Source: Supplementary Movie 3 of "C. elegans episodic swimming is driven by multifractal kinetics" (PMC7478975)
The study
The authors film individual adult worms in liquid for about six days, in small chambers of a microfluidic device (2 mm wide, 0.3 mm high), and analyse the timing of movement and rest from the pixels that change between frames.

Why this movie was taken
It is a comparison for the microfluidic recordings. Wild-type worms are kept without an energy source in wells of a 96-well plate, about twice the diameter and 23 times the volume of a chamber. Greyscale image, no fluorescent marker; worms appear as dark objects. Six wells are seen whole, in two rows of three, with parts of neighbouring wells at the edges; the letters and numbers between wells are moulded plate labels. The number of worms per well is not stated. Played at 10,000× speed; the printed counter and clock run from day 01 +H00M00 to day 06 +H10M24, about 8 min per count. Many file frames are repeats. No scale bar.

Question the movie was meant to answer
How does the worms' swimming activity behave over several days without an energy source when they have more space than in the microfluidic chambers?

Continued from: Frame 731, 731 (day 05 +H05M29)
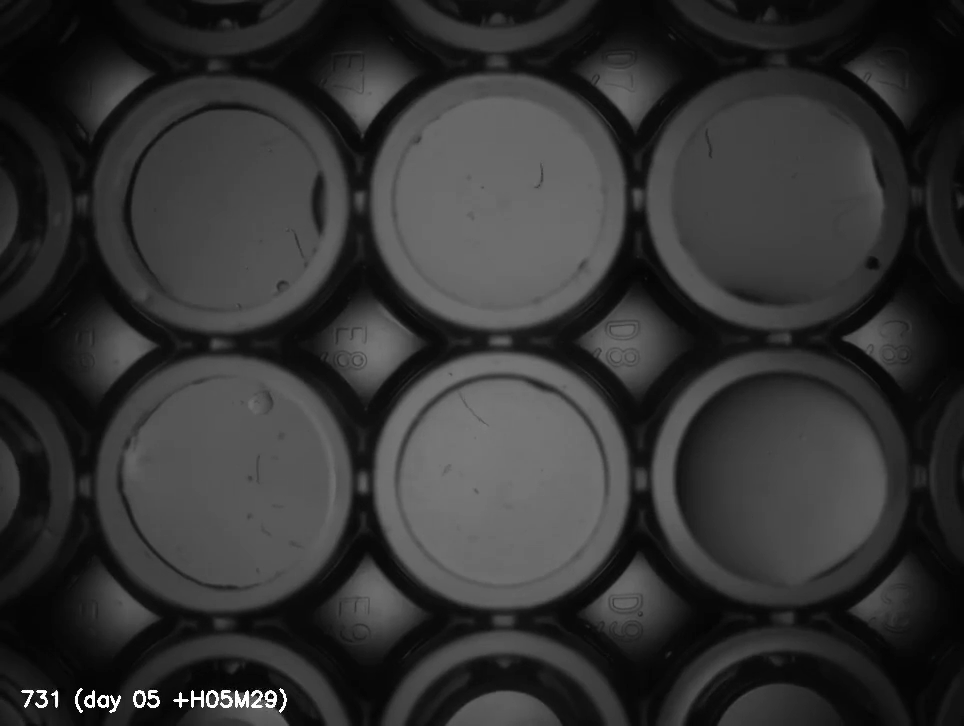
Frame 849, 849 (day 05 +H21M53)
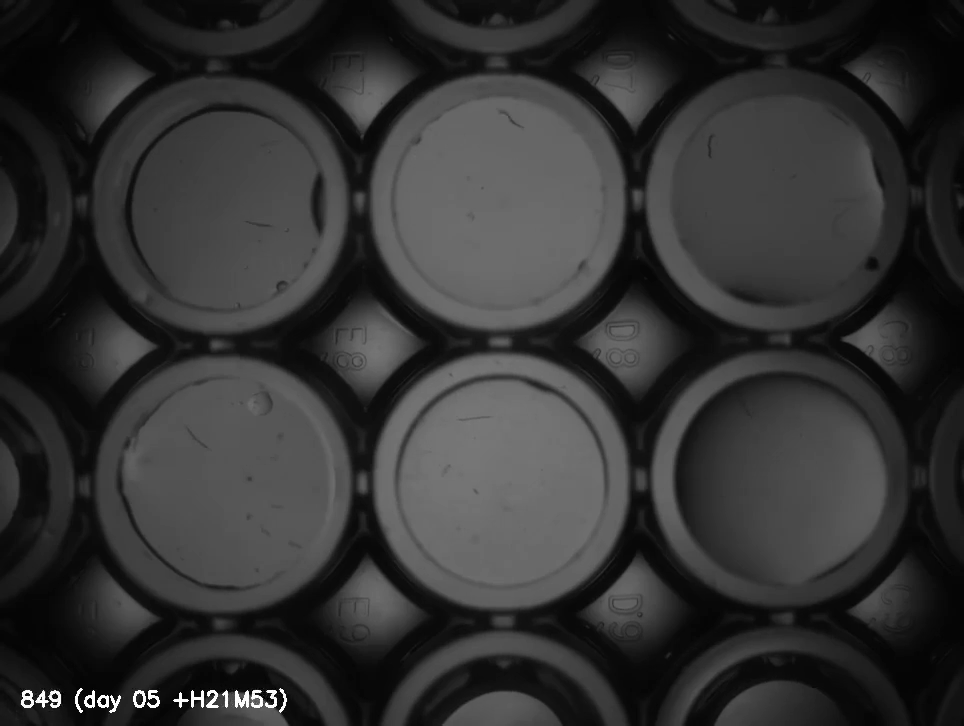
At about 118 hours without an energy source, the main surprise is recovery: two worms move again after long stillness. The upper left worm spends most of about 15 hours beside one wall, holding nearly one outline for up to three hours at a time, then from about 116 hours bends and turns inward. The lower right worm reappears at about 111 hours, lies straight in mid-well from about 112.5 to 114.3 hours, then curves, crosses the well and reaches the upper wall. Such reversible pauses fit quiescence better than spent muscle.

The upper middle worm roams widely in repeated S-shapes. The lower left worm bends in mid-well until about 112 hours, travels to the upper side, and from 114 hours lies nearly straight in one place, possibly resting.

The upper right worm gains a curl at one end over an hour or two around 111 hours, then keeps that outline almost unchanged for the next six hours, so the curl is not good evidence of continuing drive. The lower middle worm, extended for nearly 60 hours, pivots roughly 60 degrees, mostly between 104 and 112 hours, without bending waves. Passive turning is the simplest reading; death remains unproven. Individual reserves, damage or drive to rest could explain these differences.

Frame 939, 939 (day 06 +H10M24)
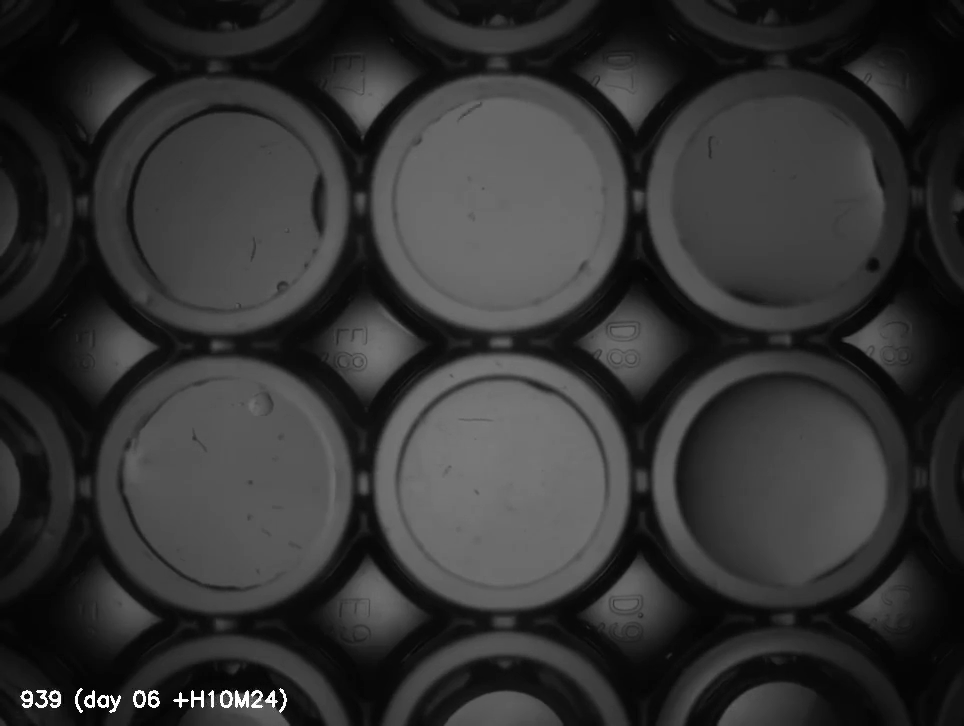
At about 130 hours without an energy source, locomotion is clear in only the two upper worms on the left and middle, with one glimpse of a third. The upper left worm keeps bending into arcs and hooks on one side of its well, reaches the side wall and turns inward, so its earlier stillness did not mark lost function. The upper middle worm rests by the upper wall, keeping nearly one place and shape from about 122 to 124.5 hours, then moves off and forms a tight C and several bends. Both still fuel nerve and muscle. The lower right worm is seen once in mid-well, bent, at about 125 hours, then is hidden again.

The lower left worm no longer travels. Over the whole interval it stays in one place while its straight body slowly develops a dark kink, mostly from about 121 hours, and shortens in outline. No bending wave is seen, so slow contraction, collapse or death is as plausible as deep rest. The upper right worm keeps its hooked-end outline throughout, almost without change. The lower middle worm, extended for about 70 hours, turns only a few degrees; death is likely but unproven in both.

Extra space therefore doesn't prevent long inactivity, and activity can persist for over five days in some animals. Samples minutes apart catch holds of an hour or more, but not short bouts, and cannot separate rest from exhaustion in a worm that never moves again.

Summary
Swimming in *C. elegans* arises when excitatory and inhibitory motor neurons bend the body by contracting one side's muscle while relaxing the other. Without an energy source, this work probably draws on glycogen and stored fat, while sleep-promoting neurons and starvation signalling can suppress it. For about the first 27 hours, all six worms rebend and range widely when they can be scored, with only short holds of place, such as one hour-long spell in the lower right worm at 15 hours. Behaviour then diverges. The upper right worm stays local from about 27 hours, bends less after about 90 and keeps one outline from about 112. The lower middle worm stops bending at about 60 hours, becomes thin and pale and afterwards mostly pivots; a small larva-like swimmer first shows beside it at 50.6 hours. The lower left worm roams until about 57 hours, then moves locally with occasional relocation, and is fixed in place from 114. The upper left worm is nearly still for much of the time between 90 and 115 hours, then recovers. It and the upper middle worm still rebend at 130 hours. The lower right worm is often hidden but rests for over five hours at 43.5 hours, then swims again.

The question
The movie answers partly. With more space, swimming outlasts five days without an energy source in some animals, but it is neither constant nor lost in step. Relocation and rebending are clear at clocks 27, 127 and 251, and in two worms up to 939. Reversible near-stillness appears as minutes at clock 127, as over five hours before clock 359, and as spells of up to three hours before clock 849, so extra volume does not abolish alternation of activity and rest. Permanent-looking inactivity appears in three worms by clock 939. In wild-type worms swimming for a few hours, most quiescent bouts last under eight minutes (PMC2834598), so counts about 8 minutes apart miss typical bouts; bout lengths, stroke rate and their trend are not measurable. No confined worms are shown, so equivalence with microfluidic chambers is untested.

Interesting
Long stillness ends differently in neighbouring wells. The lower right and upper left worms move again after hours of near-stillness, whereas three others do not. I am confident of the difference, not the cause: reserves, age, injury and drive to rest could all contribute. Imaging lipid and ATP reporters with a sleep-neuron calcium reporter in tracked worms would separate them.

The lower middle worm's decline may be reproductive, not just energetic. A mobile object a quarter of adult length appears in its well before it stops, and its body then becomes roughly a third thinner and paler, much more than that of the still-active upper middle worm. Starved hermaphrodites can be consumed by larvae hatching inside them (PMC3229504). I am fairly sure of the mobile object and the thinning, though focus may contribute, and unsure of internal hatching. High-magnification imaging of the uterus, or worms blocked from making embryos, would test it.

The lower left and upper right worms end with a slowly formed kink or curl that no bending wave follows. Slow muscle contraction around death is possible, since a wave of body-wall contraction accompanies death in *C. elegans* (PMC5863043), but collapse or weak movement would look similar. Touch or light stimulation with muscle calcium imaging would distinguish these.

